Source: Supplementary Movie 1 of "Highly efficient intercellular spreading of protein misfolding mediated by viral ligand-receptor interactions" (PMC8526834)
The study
The authors use cultured mammalian cells to ask how protein aggregates pass between cells, by cell contact or by extracellular vesicles (EV), and whether viral surface glycoproteins affect this. One model protein is NM, the prion domain of yeast Sup35, expressed in the cytosol; it can exist in a soluble or an aggregated, self-templating state.

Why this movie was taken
To follow recipient cells over time after EV addition. The recipients are human HEK cells expressing soluble NM-GFP. The EV come from HEK donor cells carrying aggregated, HA-tagged NM and transfected with the vesicular stomatitis virus glycoprotein VSV-G. Green is NM-GFP: diffuse when soluble, concentrated into bright structures when aggregated. The EV and donor NM-HA carry no fluorescent label here. Single panel, automated confocal microscope, one image every 20 min, 45 frames, up to about 15 h. The paper is inconsistent on the start: directly after EV addition, or 2 h later. No clock or scale bar is printed.

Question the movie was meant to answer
Does the distribution of NM-GFP in the recipient cells change after EV exposure, and if so when and in how many cells?

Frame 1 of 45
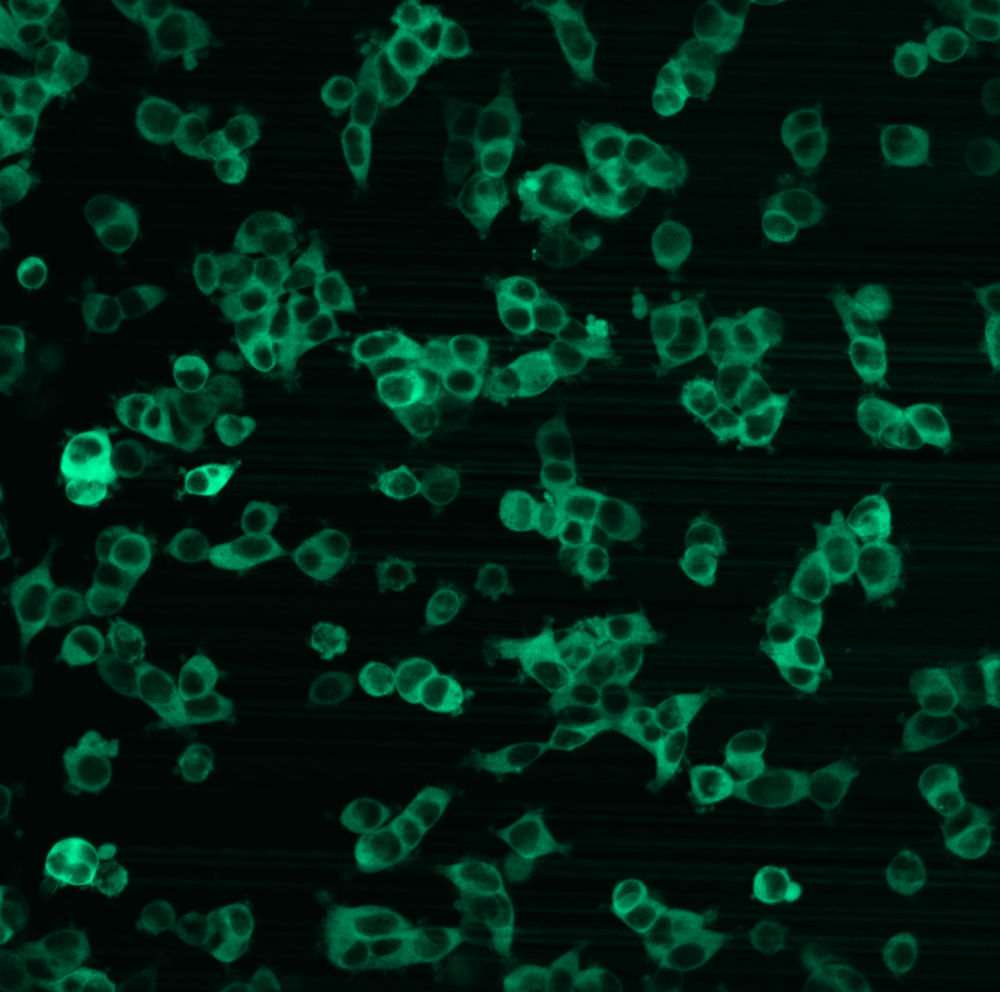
These HEK cells are a reporter for protein-templated aggregation: each makes NM-GFP, the Sup35 prion domain, which has no sequence homologue among mammalian proteins (PMC6048315) and can stay soluble until an aggregated NM seed reaches it. A seed that contacts this pool should recruit soluble NM-GFP onto its ends, turning an even haze into bright foci or fibres while the surrounding cytosol dims. The obstacle is topological, because seeds inside a vesicle are separated from the cytosol by the vesicle membrane and, after uptake, by the endosomal membrane too. VSV-G is known from viral work to bind LDL-receptor family proteins (PMC5847621) and fuse membranes at endosomal pH (PMC3280520), so it could open that route; the unlabelled EV and NM-HA seeds cannot be followed here, only their effect.

At this point nearly all recipients hold NM-GFP in the soluble state: it fills the cytosol smoothly and leaves nuclei as dark ovals, so the protein is largely cytosolic. Cells differ in brightness, probably through expression level and rounding, and the few brightest, rounded cells do not by themselves show aggregation. Faint dots over a few nuclei, and tiny bright specks beside one dim cell, are ambiguous. Some cells are blebbed or spiky, perhaps stressed or poorly spread, while most sit in small attached clusters. This is essentially the pre-conversion baseline.

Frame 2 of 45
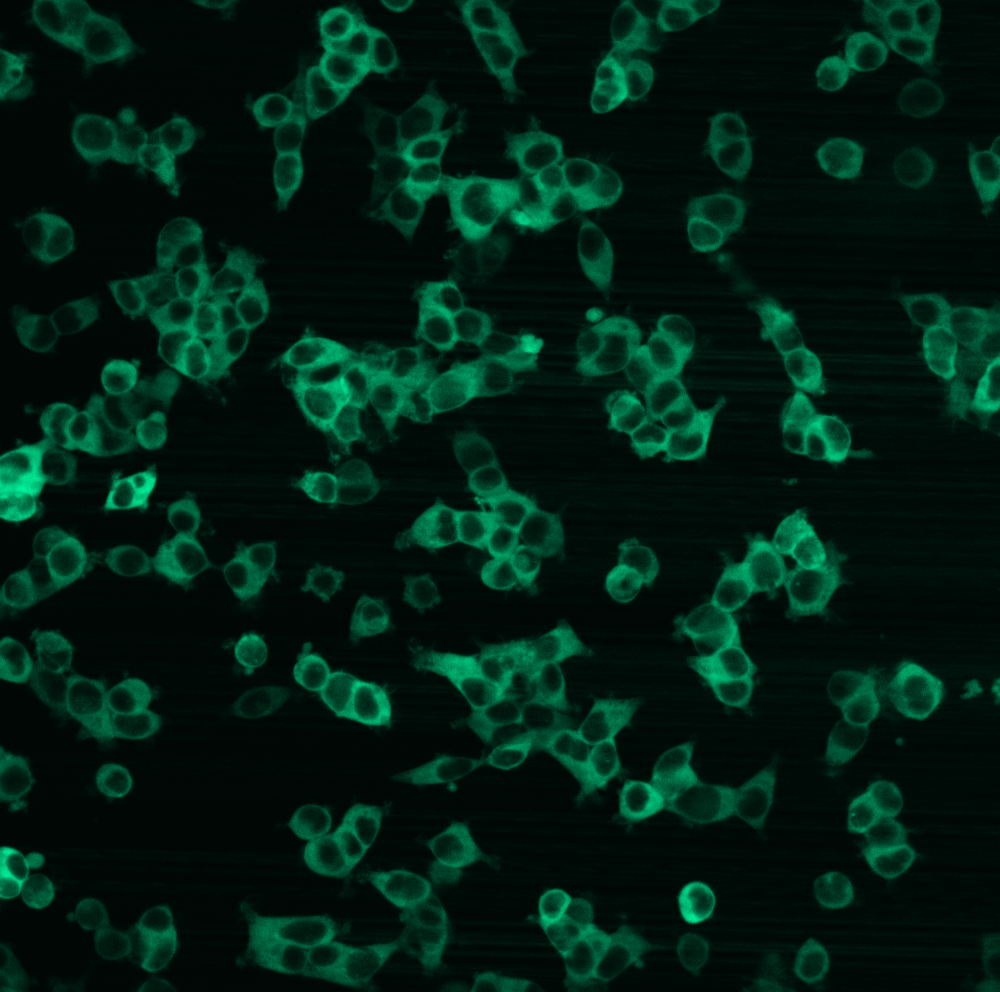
The recipients still hold NM-GFP almost entirely in the soluble state 20 min on: the cytosol stays smooth around dark nuclei, and no cell has visibly traded its haze for bright foci or fibres. Isolated pinpoints lie over the dark nuclei of a few cells, one in the long chain and one in a small cluster toward the lower right, and both were already faintly there in the first frame. Their position suggests small deposits of NM-GFP inside the nucleus rather than assemblies just seeded in the cytosol. The specks beside the dim cell are no longer evident, so they were not a sustained conversion.

What did change is adhesion and shape. A round cell becomes a tapered spindle, another rounded cell at a cluster edge flattens against its neighbours, and a heavily blebbed cell becomes smoother, suggesting some cells are settling after handling rather than dying. Vesicle uptake and fusion may already be under way; in earlier work donor NM was found on recipient neuroblastoma cells within 1 h (PMC4958257). Seeds would still need time to recruit enough NM-GFP to be seen.

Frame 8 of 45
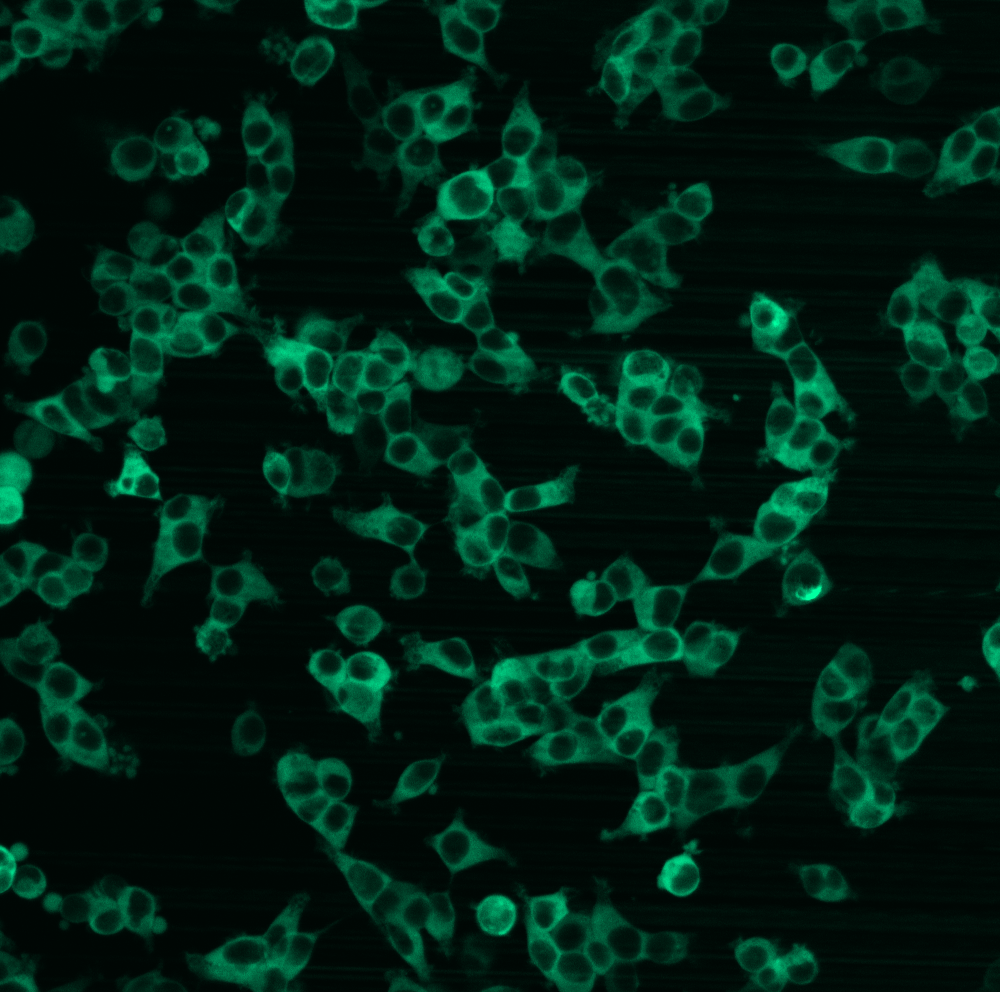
NM-GFP has now probably converted in one recipient. In the cell at the end of the long chain, a cytosolic focus first shows beside the nucleus about 1 h 20 min into the movie and grows over the next 40 to 60 min into an intense crescent, while the rest of its cytosol looks dimmer than its neighbours'. Condensation with depletion is what templated growth predicts: assembled ends capture soluble NM-GFP until the free pool runs low. The pinpoint seen earlier in this cell lay over the opposite part of the nucleus and is still there once the new focus has formed, so it was not the start of this assembly. A VSV-G-delivered seed fits, but spontaneous aggregation cannot be excluded from one cell without a control.

A second, smaller bright patch is just showing beside a nucleus at the top of the right-hand chain, not next to the first cell. Cells adjoining the first converter remain diffuse, so there is no visible spread to neighbours yet. Nearly all other recipients also keep smooth cytosol, so conversion is rare at about 2 h 20 min into the movie. Meanwhile many cells spread, migrate and rearrange their clusters, while one beside a compact cluster blebs heavily without forming an aggregate.

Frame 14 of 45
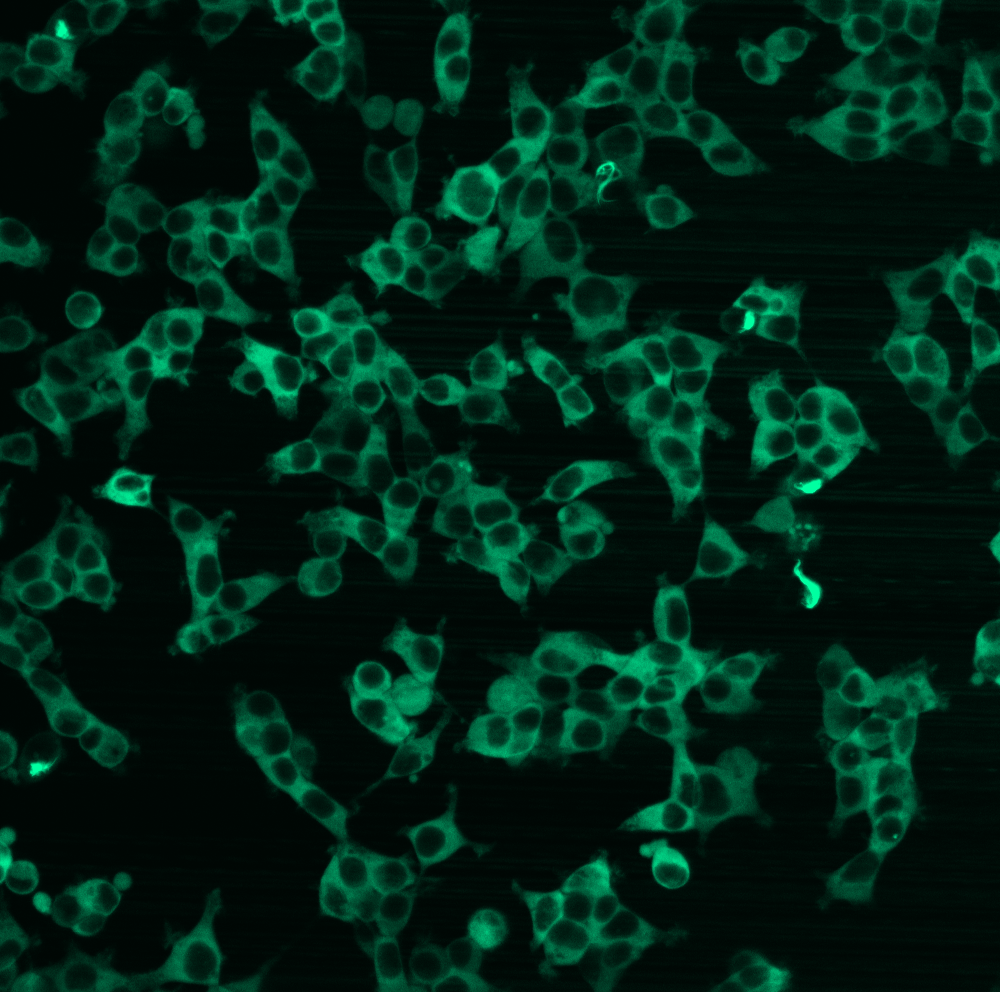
Conversion has moved beyond a single cell: about six recipients now hold NM-GFP in large intense assemblies, while the great majority stay diffuse. In the first converter, the cell rounds and the crescent dims for one time point, probably by leaving the focal plane, then a long wavy ribbon lies there with almost no visible cytosolic haze around it. That suggests fibres bundled and elongated until the soluble pool was nearly spent, though leakage from a damaged cell could add to the loss.

The five other cells show their first foci close together, between roughly 2 h 20 min and 3 h. Compact clumps form within about 40 to 60 min, whereas one fine streak lengthens and curls over some 100 min. In a cell at the left, a dot over the nucleus stays put while a separate cytosolic clump grows and its haze fades, so the two are distinct deposits. A wait of 1 to 3 h followed by growth over tens of minutes fits seeds entering the cytosol rarely, then templating limited by available NM-GFP.

One new converter adjoins the first, so contact transfer is possible there; the others are scattered across separate clusters, favouring independent seeding, presumably by EV. Spontaneous nucleation remains untested here. Cells with diffuse NM-GFP keep spreading and rearranging.

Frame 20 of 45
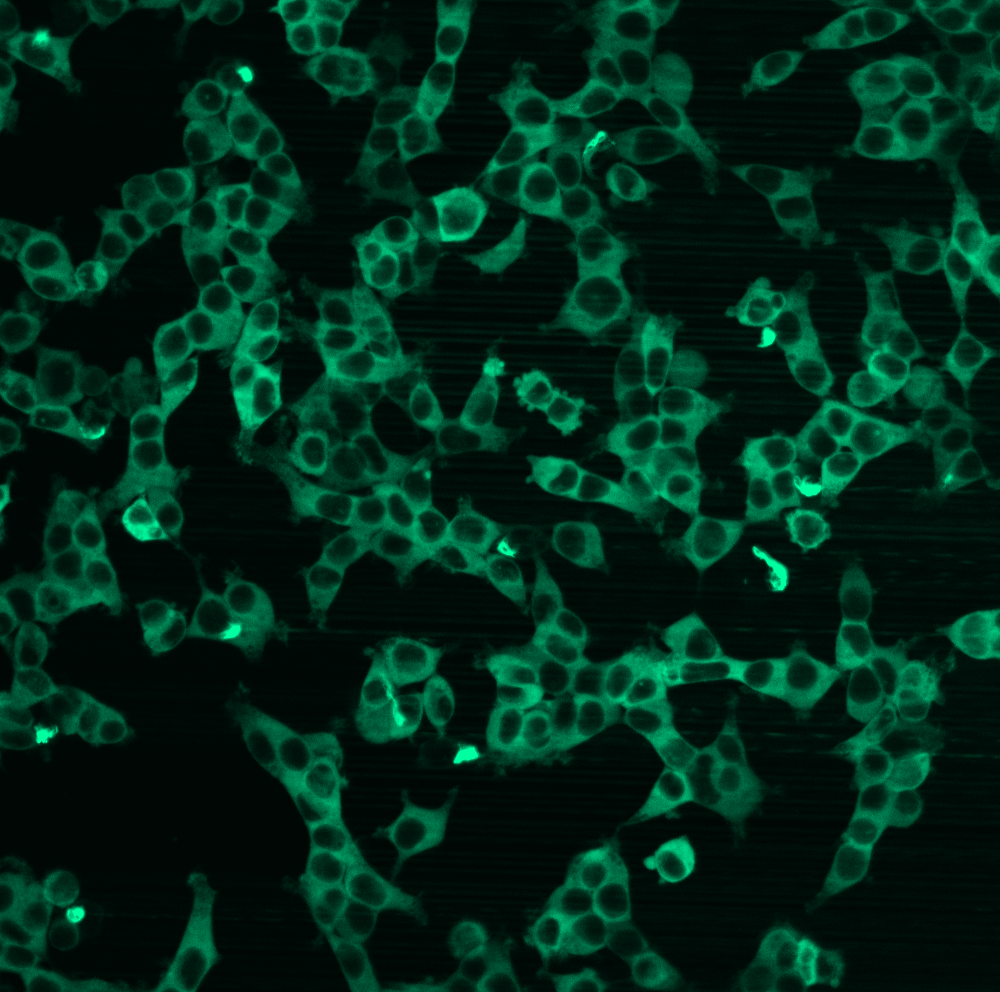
NM-GFP conversion is recruiting more recipients: roughly twelve cells now hold large intense assemblies, about twice the count two hours earlier, though most still keep soluble protein. The established assemblies persist without visibly dissolving, as expected of stable, self-templated fibres, and the first converter's ribbon still lies in almost no detectable haze.

New conversions remain staggered but quick. In one small cluster, a focus becomes a bright clump within about 20 to 40 min, then that cell shifts to the cluster's edge with its cytosol almost invisible. A cell in the central chain goes from diffuse to a compact clump beside a dim cell body in a similar time. Growth therefore seems fast once a seed takes hold, leaving seed access as the probable slow step.

The same small cluster shows conversion in a cell that has just divided. A rounded cell with NM-GFP filling its nuclear space and no visible assembly splits into two round daughters at about 4 h 40 min. A focus forms in one, on the side facing its sister, then in the other 20 min later, and by about 5 h 40 min one continuous fibre runs through both. The fibre probably passes along the bridge that still joins them, so one seeding event could convert both sisters. Other new converters appear in separate clusters. A pair of cells blebs strongly while staying diffuse, so blebbing alone does not predict conversion.

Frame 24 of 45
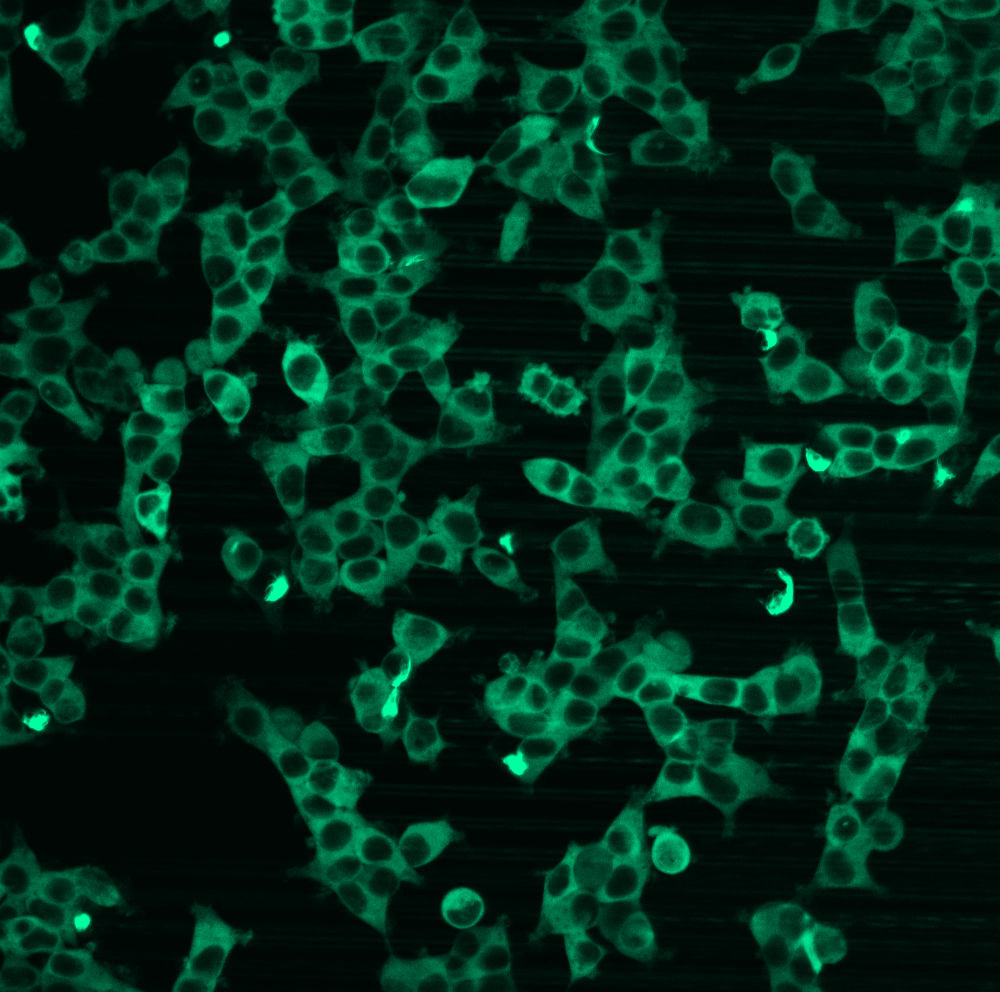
NM-GFP conversion keeps spreading cell by cell: roughly fifteen or more recipients now hold assemblies, counting small ones, while most stay diffuse about 7 h 40 min into the movie. One converter near the long chains shows the soluble pool being spent. Its clump, already bright, becomes spiky as the haze around its nucleus fades over 40 to 60 min, leaving it almost invisible. Projecting bundles fed by the free protein would explain both changes.

Its touching neighbour gains faint streaks and then one short streak beside its nucleus, still amid full haze. Passage through contact is plausible, but an independent EV seed would look the same. In a denser cluster, fine parallel fibres appear within about 20 to 40 min while much haze remains, probably an early stage before depletion.

The fibre shared by the two sister cells thickens on both sides and narrows to a tight waist where they meet, as if the closing bridge pinches it; the haze in both sisters dims, so each half is drawing on its own cell's pool.

One earlier crescent disappears within a single interval, so the persistence I described is not universal here. Loss of focus is likelier than dissolution. Strongly fluorescent cells that round or change shape remain diffuse, so high NM-GFP alone does not ensure conversion.

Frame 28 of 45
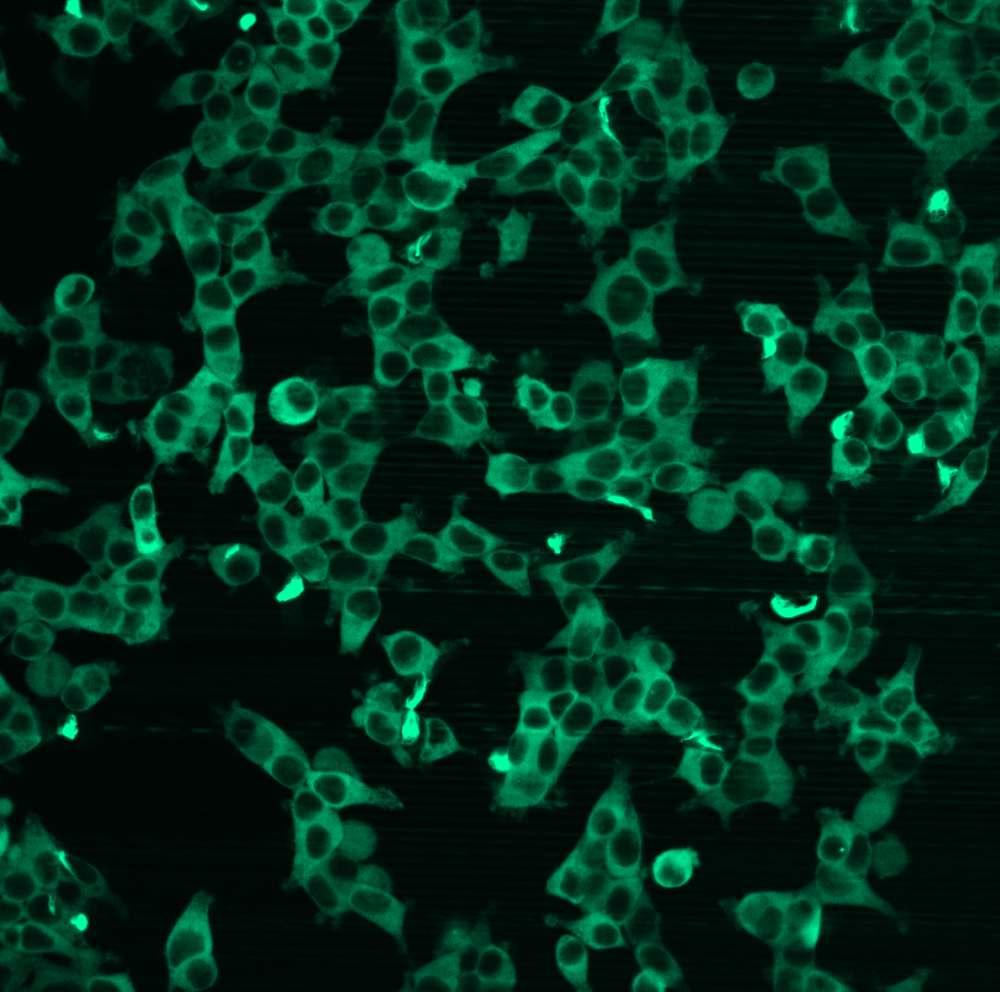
NM-GFP keeps converting in scattered recipients, with roughly twenty or more cells holding assemblies about 9 h into the movie, while most remain diffuse. At the lower margin of the central cluster, faint streaks and a separate speck become one long, bright ribbon over about 40 to 60 min, as if several assemblies lengthened and bundled together.

Growth rate differs between cells, so my earlier picture of uniformly fast growth needs qualifying. The streak beside one nucleus only thickens over 80 min while its cytosol stays hazy, whereas a cell in the upper right cluster gathers its focus into a dense cap over a nearly empty body. Seed number, fibre ends or NM-GFP supply could explain this. The fine parallel fibres in the dense cluster become a thick curl beside dimmer cytosol, supporting an early stage before depletion.

Another crescent fades and then returns as a ribbon, which favours movement through focus over dissolution.

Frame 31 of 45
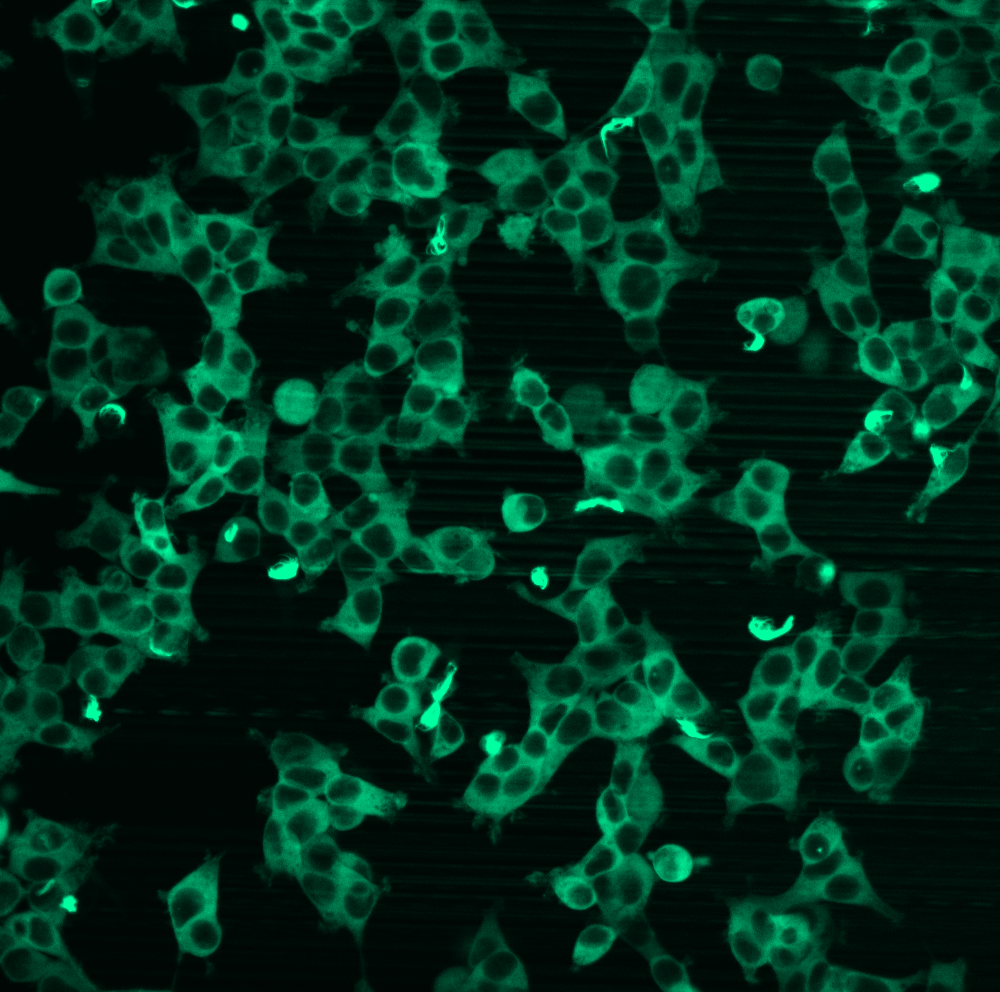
NM-GFP conversion continues slowly at about 10 h into the movie: a few recipients join or complete it, while most stay diffuse. The clearest is a cell that has lain close to the first converter and blebbed for hours while diffuse. Its uneven haze gathers into one clump over about 40 to 60 min, leaving a barely visible body, as expected if growing fibres consume the free pool. Contact transfer is possible after so long beside a converter, but the delay does not favour it over a late EV seed. In the left cluster, a previously smooth cell gains a thin crescent at its edge within 40 min, probably an early assembly.

The slow streak noted earlier is now a compact clump in a dimmer cytosol, so that cell seems to be depleting its pool gradually. By contrast, the pinpoint inside a nucleus in the lower right, traceable back to the first frames, holds the same brightness for an hour without dimming its cell. Such a dot is probably separated from the cytosolic pool and does not act as its template.

Established ribbons move with their cells but persist. One large rounded cell loses its dark nucleus and becomes evenly filled, perhaps entering mitosis or leaving the nuclear plane, without aggregating.

